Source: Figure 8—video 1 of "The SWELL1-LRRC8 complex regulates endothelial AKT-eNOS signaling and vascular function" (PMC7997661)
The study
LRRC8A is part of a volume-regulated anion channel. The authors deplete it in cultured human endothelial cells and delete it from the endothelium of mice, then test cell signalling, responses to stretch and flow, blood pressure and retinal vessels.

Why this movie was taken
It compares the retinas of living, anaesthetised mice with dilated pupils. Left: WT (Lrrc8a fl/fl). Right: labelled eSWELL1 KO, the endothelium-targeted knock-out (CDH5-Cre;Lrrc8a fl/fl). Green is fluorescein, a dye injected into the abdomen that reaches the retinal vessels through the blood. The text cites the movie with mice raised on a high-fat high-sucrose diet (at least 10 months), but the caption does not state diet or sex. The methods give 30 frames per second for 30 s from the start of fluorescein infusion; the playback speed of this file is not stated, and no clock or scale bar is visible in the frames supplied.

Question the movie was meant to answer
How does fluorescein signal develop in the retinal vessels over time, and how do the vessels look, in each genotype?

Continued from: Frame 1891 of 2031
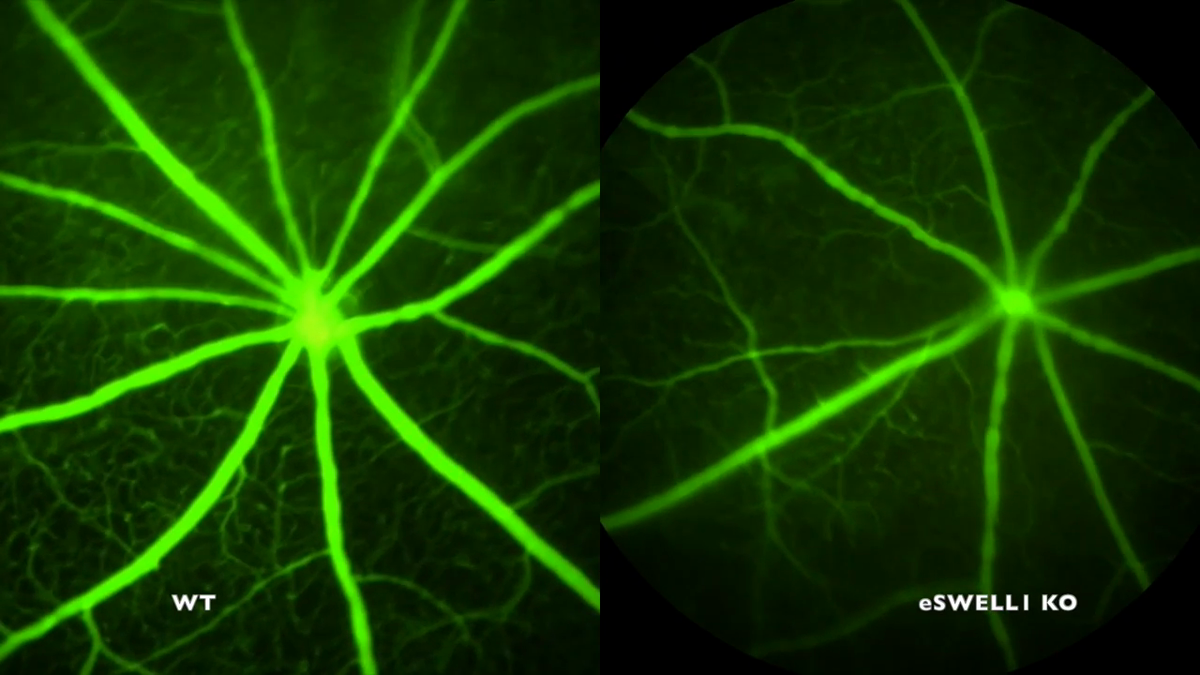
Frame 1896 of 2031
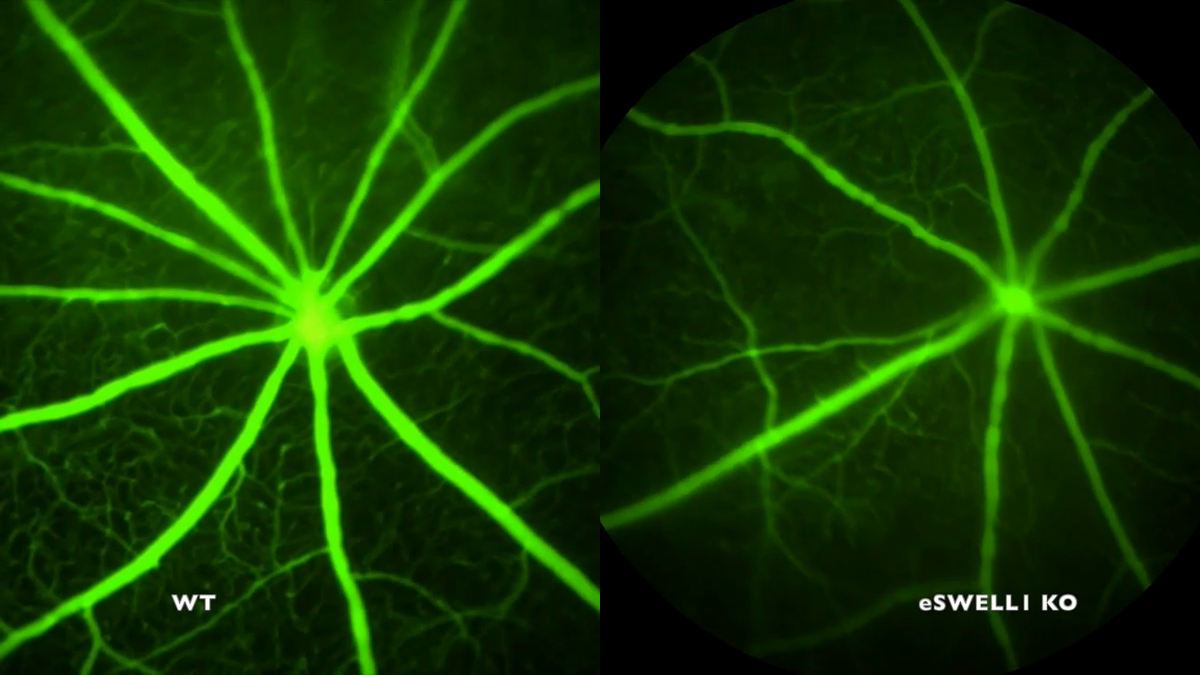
Neither circulation visibly changes over these five frames: fluorescein stays inside the same vessels, with no detectable rise in the blood, no new filling and no leak. That is expected, because abdominal uptake alters blood dye slowly and this interval would last only about a sixth of a second if played in real time.

The knock-out eye makes a quick excursion and returns. Its disc, trunks and fine branches shift together and dim slightly, then recover, so this is movement of the eye, perhaps with a breath, rather than a pulse of flow or loss of dye. The swellings along the bent trunk and the trunk below the disc travel with their vessels, which adds modest support for real contour features over fixed optical distortion. It does not show whether they lie in the wall or the blood column, or whether loss of LRRC8A produced them.

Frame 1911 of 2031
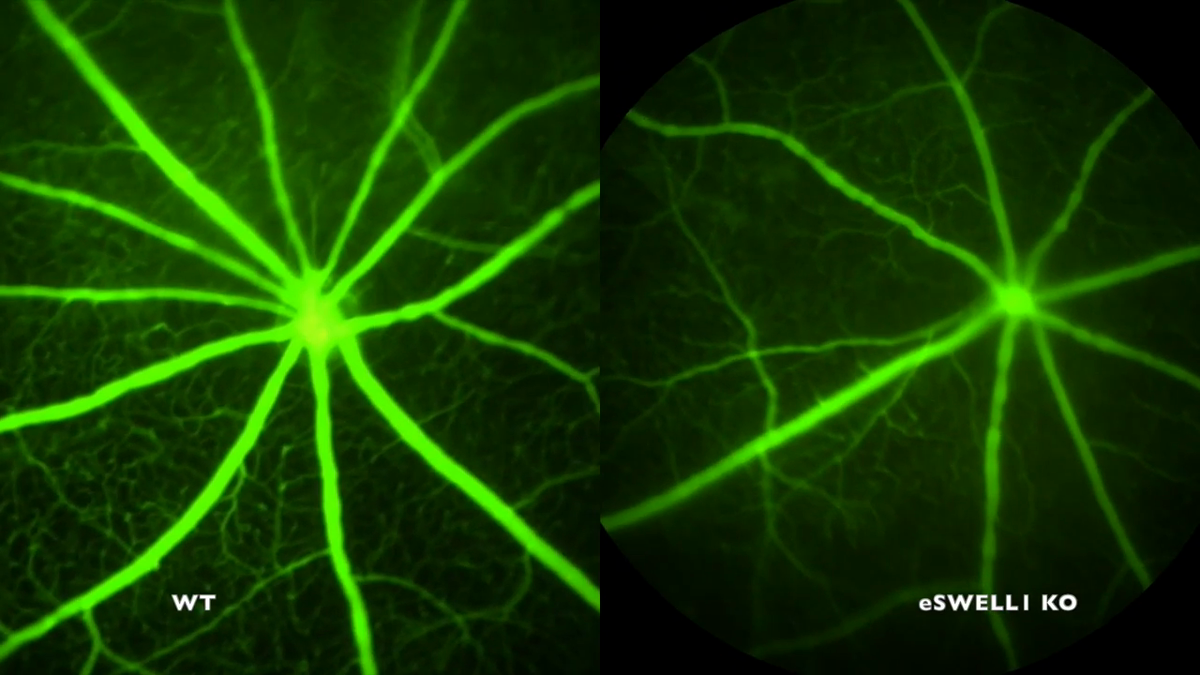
Both retinas hold their fluorescein in the same vessels over these fifteen frames, with no detectable rise, new filling or leak. Absorption from the abdomen is too slow to alter blood dye much in what would be half a second at 30 frames per second.

The WT eye jerks sideways and returns. During the jerk, trunks running across the movement broaden and the fine mesh smears, while trunks lying along it stay crisp; within a few frames all regain their former width and the same capillary-scale loops reappear. Endothelium and pericytes could not widen and restore vessels selectively by orientation this fast, so this is motion blur. It shows that movement alone can produce the directional broadening seen earlier in the knock-out.

The knock-out eye also makes another small excursion and returns, probably with breathing, and its beaded contours and twisting branches travel with it unchanged. Nothing here adds to the genotype comparison.

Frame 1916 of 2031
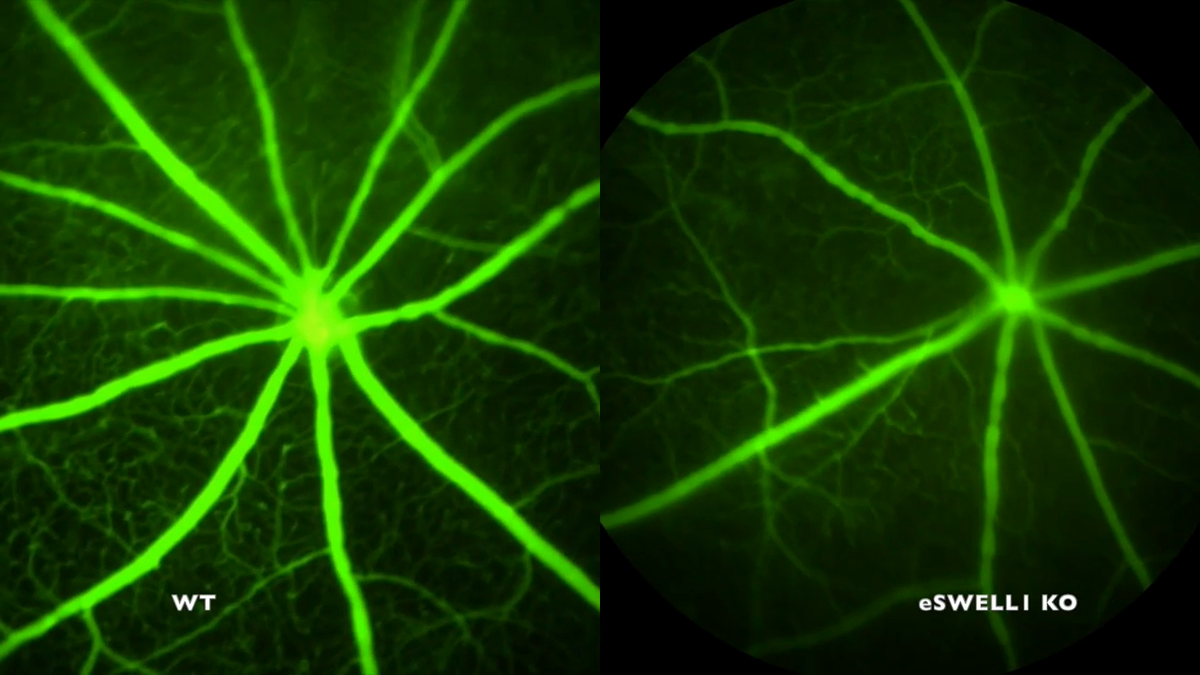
Neither circulation changes detectably over these five frames: fluorescein stays in the same vessels of both retinas, with no measurable rise, new filling or leak. This would be only about a sixth of a second at 30 frames per second, too short for abdominal uptake to alter blood dye noticeably.

The WT trunks and capillary-scale mesh hold still, while the knock-out's disc, trunks and twisting branches shift very slightly together, as expected from a small eye movement. The swellings along the knock-out's bent trunk and the trunk below its disc keep their places relative to neighbouring branches. Smooth-muscle contraction rhythms in small arteries usually take seconds, so this interval alone could not reveal them; the persistence of the swellings over the much longer earlier intervals is better evidence for stable contours. Nothing here shows whether loss of LRRC8A caused them.

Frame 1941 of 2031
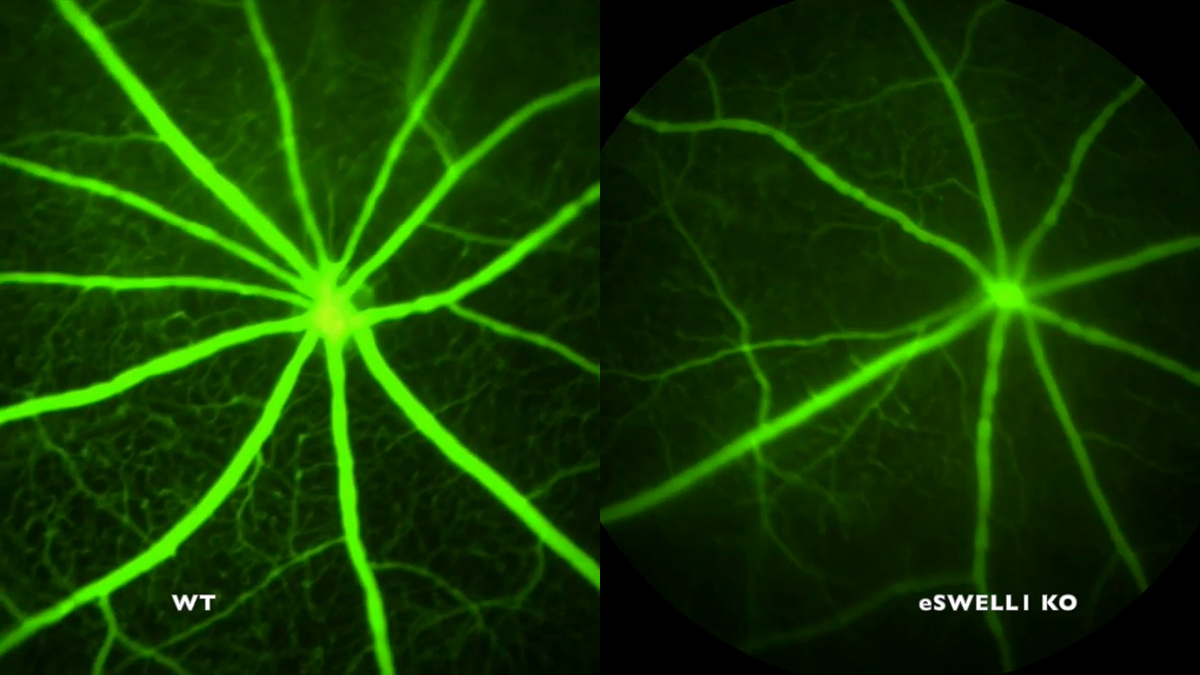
Neither circulation changes detectably: fluorescein stays in the same trunks and fine branches of both retinas, with no measurable rise, new filling or leak. Dye in the blood is supplied and cleared too slowly to alter much in what would be less than a second at 30 frames per second.

What moves is the eye. The knock-out's disc and vessels make a brief excursion together, return, and begin a similar one about 17 frames later. With the earlier excursions, this recurrence strengthens the case for breathing: if playback is real time, that spacing would be roughly 100 breaths per minute, plausible for an anaesthetised mouse. The heart would normally beat several times faster. The WT retina holds still, then shifts sideways late, its trunks and capillary-scale loops moving as one.

The knock-out's beaded contours and twisting branches survive each displacement, as expected of stable anatomy, but this does not link them to LRRC8A loss.

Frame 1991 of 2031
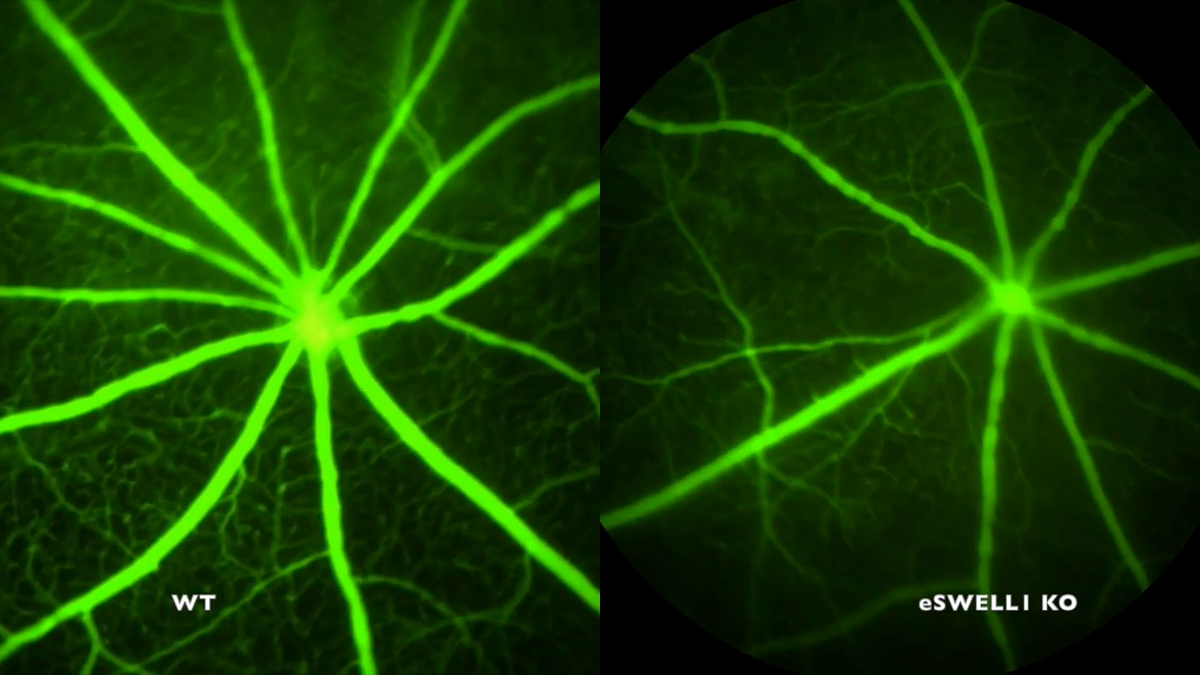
Fluorescein is still rising slowly in the blood: over what would be under two seconds at 30 frames per second, the knock-out trunks brighten by roughly a tenth and the unsaturated WT trunks by a few percent. Some of the knock-out's gain may reflect eye position. The dye stays in the same vessels of both retinas, with no new filling or leak.

The WT eye now sways repeatedly, its disc, trunks and capillary-scale mesh shifting together and returning at least twice. This suggests that breathing may move this eye too. During one return, trunks lying across the movement broaden and the mesh smears, while trunks lying along it stay crisp; all recover within about nine frames, which again means motion blur rather than dilation or escaping dye. A faint branch between two upper trunks shows two parallel lines when the eye is at rest and narrows towards one when it is displaced. One vessel seen out of focus, with its two edges apart, explains this better than two neighbouring vessels.

The knock-out eye keeps making its brief excursions, again 16 to 20 frames apart, and its beaded trunks and twisting branches travel with it. The genotype comparison still rests on anatomy and on unequal brightness, not on any barrier change.

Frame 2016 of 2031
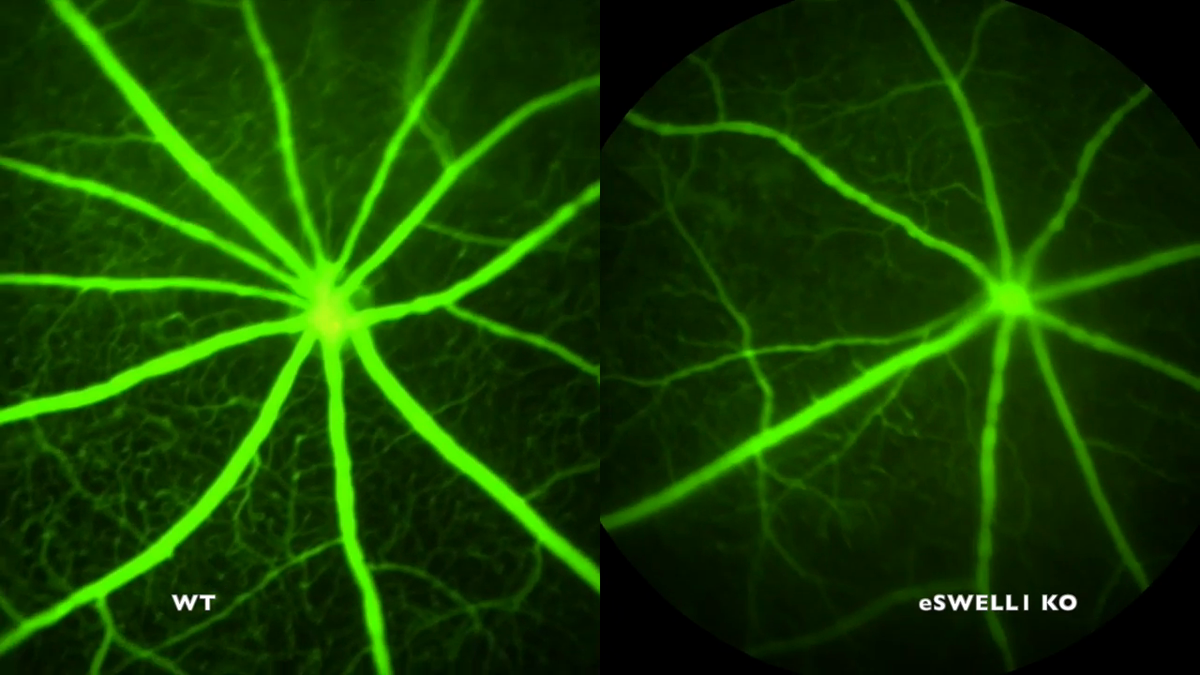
Neither circulation changes visibly: fluorescein stays in the same vessels of both retinas, with no new filling or leak over what would be under a second at 30 frames per second.

The knock-out eye moves briefly. Its widest trunk and the bent trunk broaden and partly double, while the upper trunk and the long crossing vessel stay comparatively crisp. Within nine frames the beaded edges and short, twisting branches are back in the same places. This reproduces the directional broadening seen earlier in this eye and favours motion over astigmatic defocus; vessel walls could not dilate and recover so selectively.

The WT eye shifts sideways, returns and shifts again, carrying its trunks and capillary-scale mesh together. About eight frames separate these displaced positions, which is fast for anaesthetised breathing at real-time playback. Most earlier WT excursions were about 16 to 28 frames apart, however, so breathing remains possible and this short gap may be an extra twitch. The faint branch between two upper trunks is paired at rest and nearly single in each displaced position, which supports an optical doubling of one vessel.

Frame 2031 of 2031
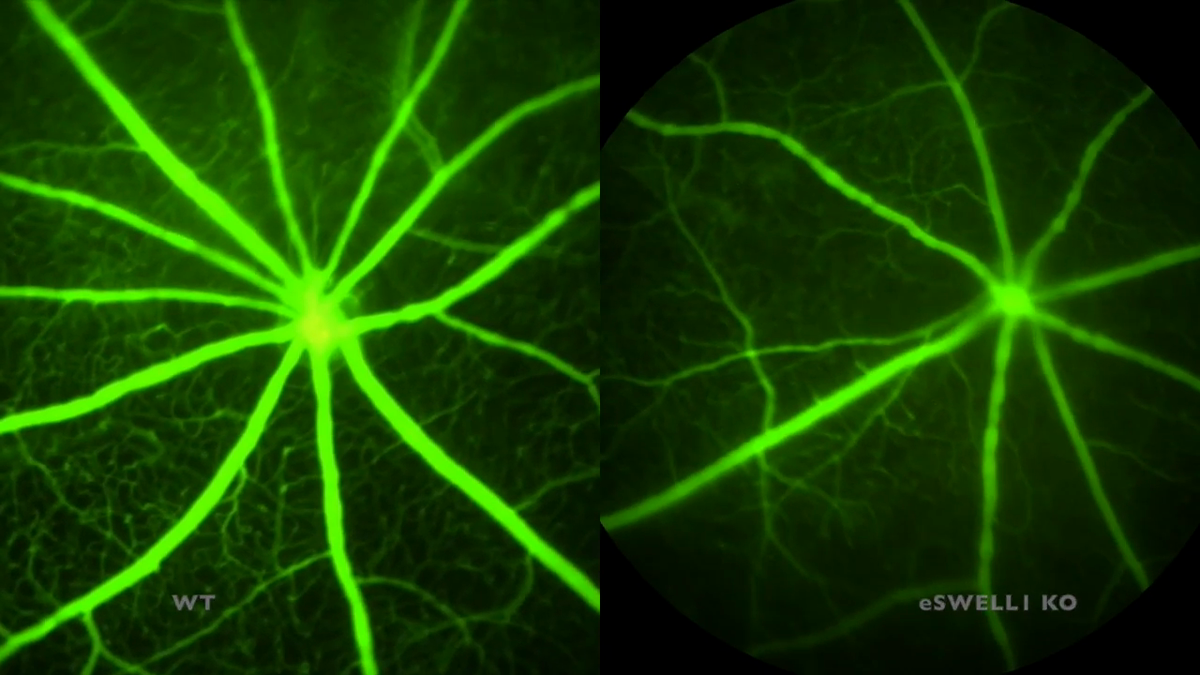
Neither circulation changes visibly in these last fifteen frames: fluorescein stays in the same vessels of both retinas, with no new filling or leak. The WT eye shifts once more. Trunks lying across the movement broaden and the capillary-scale mesh smears, then both sharpen within about two frames, which is motion blur rather than dilation. The knock-out eye makes a brief excursion and returns, its beaded trunks and twisting branches intact. The faint WT branch between two upper trunks looks nearly single before the shift and paired after it, again following eye position.

Over the whole movie, both retinas began to fill at nearly the same time and then gradually, as expected from abdominal uptake. Blood dye never reached a plateau: WT trunks stopped brightening only where the signal saturated. Neither retina leaked grossly, and tissue between vessels brightened only in proportion to the vessels. The knock-out stayed dimmer, and it shows sparser fine vessels and somewhat more irregular trunk contours. Those contours are probably anatomical, but one eye per genotype, with unequal signal and focus, cannot show that LRRC8A loss reduced flow or capillary density.

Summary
Retinal blood enters at the optic disc, spreads through radiating arteries and capillaries, and returns in veins. Endothelial tight junctions normally keep most fluorescein inside. Neither retina showed a vessel through frame 261, probably because dye was still crossing from the abdomen into the blood. The first signal then rose in both discs and widest trunks within about 20 frames of each other, but the knock-out climbed about half as steeply and so looked later. Both brightened along their lengths without a moving dye front or separate venous phase, as expected when blood dye rises over many circulation times. From about frame 1026, small WT vessels emerged, forming a looping mesh by 1536. The knock-out's fine, twisting branches began to show around 1281 and sharpened after a focus change near 1400. Dye was still rising at the end; from about 1791 the WT disc and wide trunks were saturated and could not show it. Brief broadenings were motion blur from recurring eye excursions, and the knock-out's longer blur (about 1361 to 1401) was probably defocus; none was dilation. At 30 frames per second the file lasts about 68 seconds, but it exceeds the stated 30-second recording, so true times are uncertain.

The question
The movie answers partly. Fluorescein rises gradually in both genotypes and stays largely intravascular. The knock-out is dimmer, but its trunks grow by similar proportions over the same intervals (frames 516, 771, 1026, 1791), so no clear filling delay is seen. Late frames (1916, 2031) show smooth to mildly undulating WT trunks with an extensive fine mesh. The knock-out has fewer visible fine vessels, short twisting branches and beaded contours on some trunks. Neither shows a spreading leak; tissue between vessels brightens in proportion to nearby trunks, which fits unresolved capillaries or scattered light, though slight leakage cannot be excluded. The dimness cannot be assigned to retinal flow, because abdominal uptake, start time, focus, illumination and baseline haze also differ or are uncontrolled. Saturation also makes wide WT trunks look broader late on, so late calibre comparisons mislead. One eye per genotype, with diet and sex unstated, cannot establish that LRRC8A loss caused the differences.

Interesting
1. The knock-out's bent trunk and the trunk below its disc keep beaded edges through focus changes and eye movements. Width varies by roughly 6 to 10 percent along most knock-out trunks, against 4 to 6 percent along most WT trunks, a modest difference with overlap: one knock-out trunk is smoother than any measured in WT. Uneven smooth-muscle tone or wall remodelling could explain it. I am fairly confident the contours are stable, but unsure of their cause. Adaptive-optics imaging before and after a vasodilator, then smooth-muscle actin staining, would separate tone from structure.

2. Short, twisting branches flank the knock-out's widest trunk, where a WT-like mesh is not evident. They could be remodelled vessels remaining after capillary loss, or the only part of a normal bed in focus. My confidence in capillary loss is low. OCT angiography at all depths, then whole-mount endothelial and collagen IV staining to find empty sleeves, would test this in several littermates.

3. A long knock-out vessel runs across the radial pattern, over or under the widest trunk. It could be a collateral or an ordinary variant. The crossing is clear, but any connection or link to genotype is a guess. Depth-resolved angiography and labelled blood-cell tracking would show its layer, connections and flow direction.

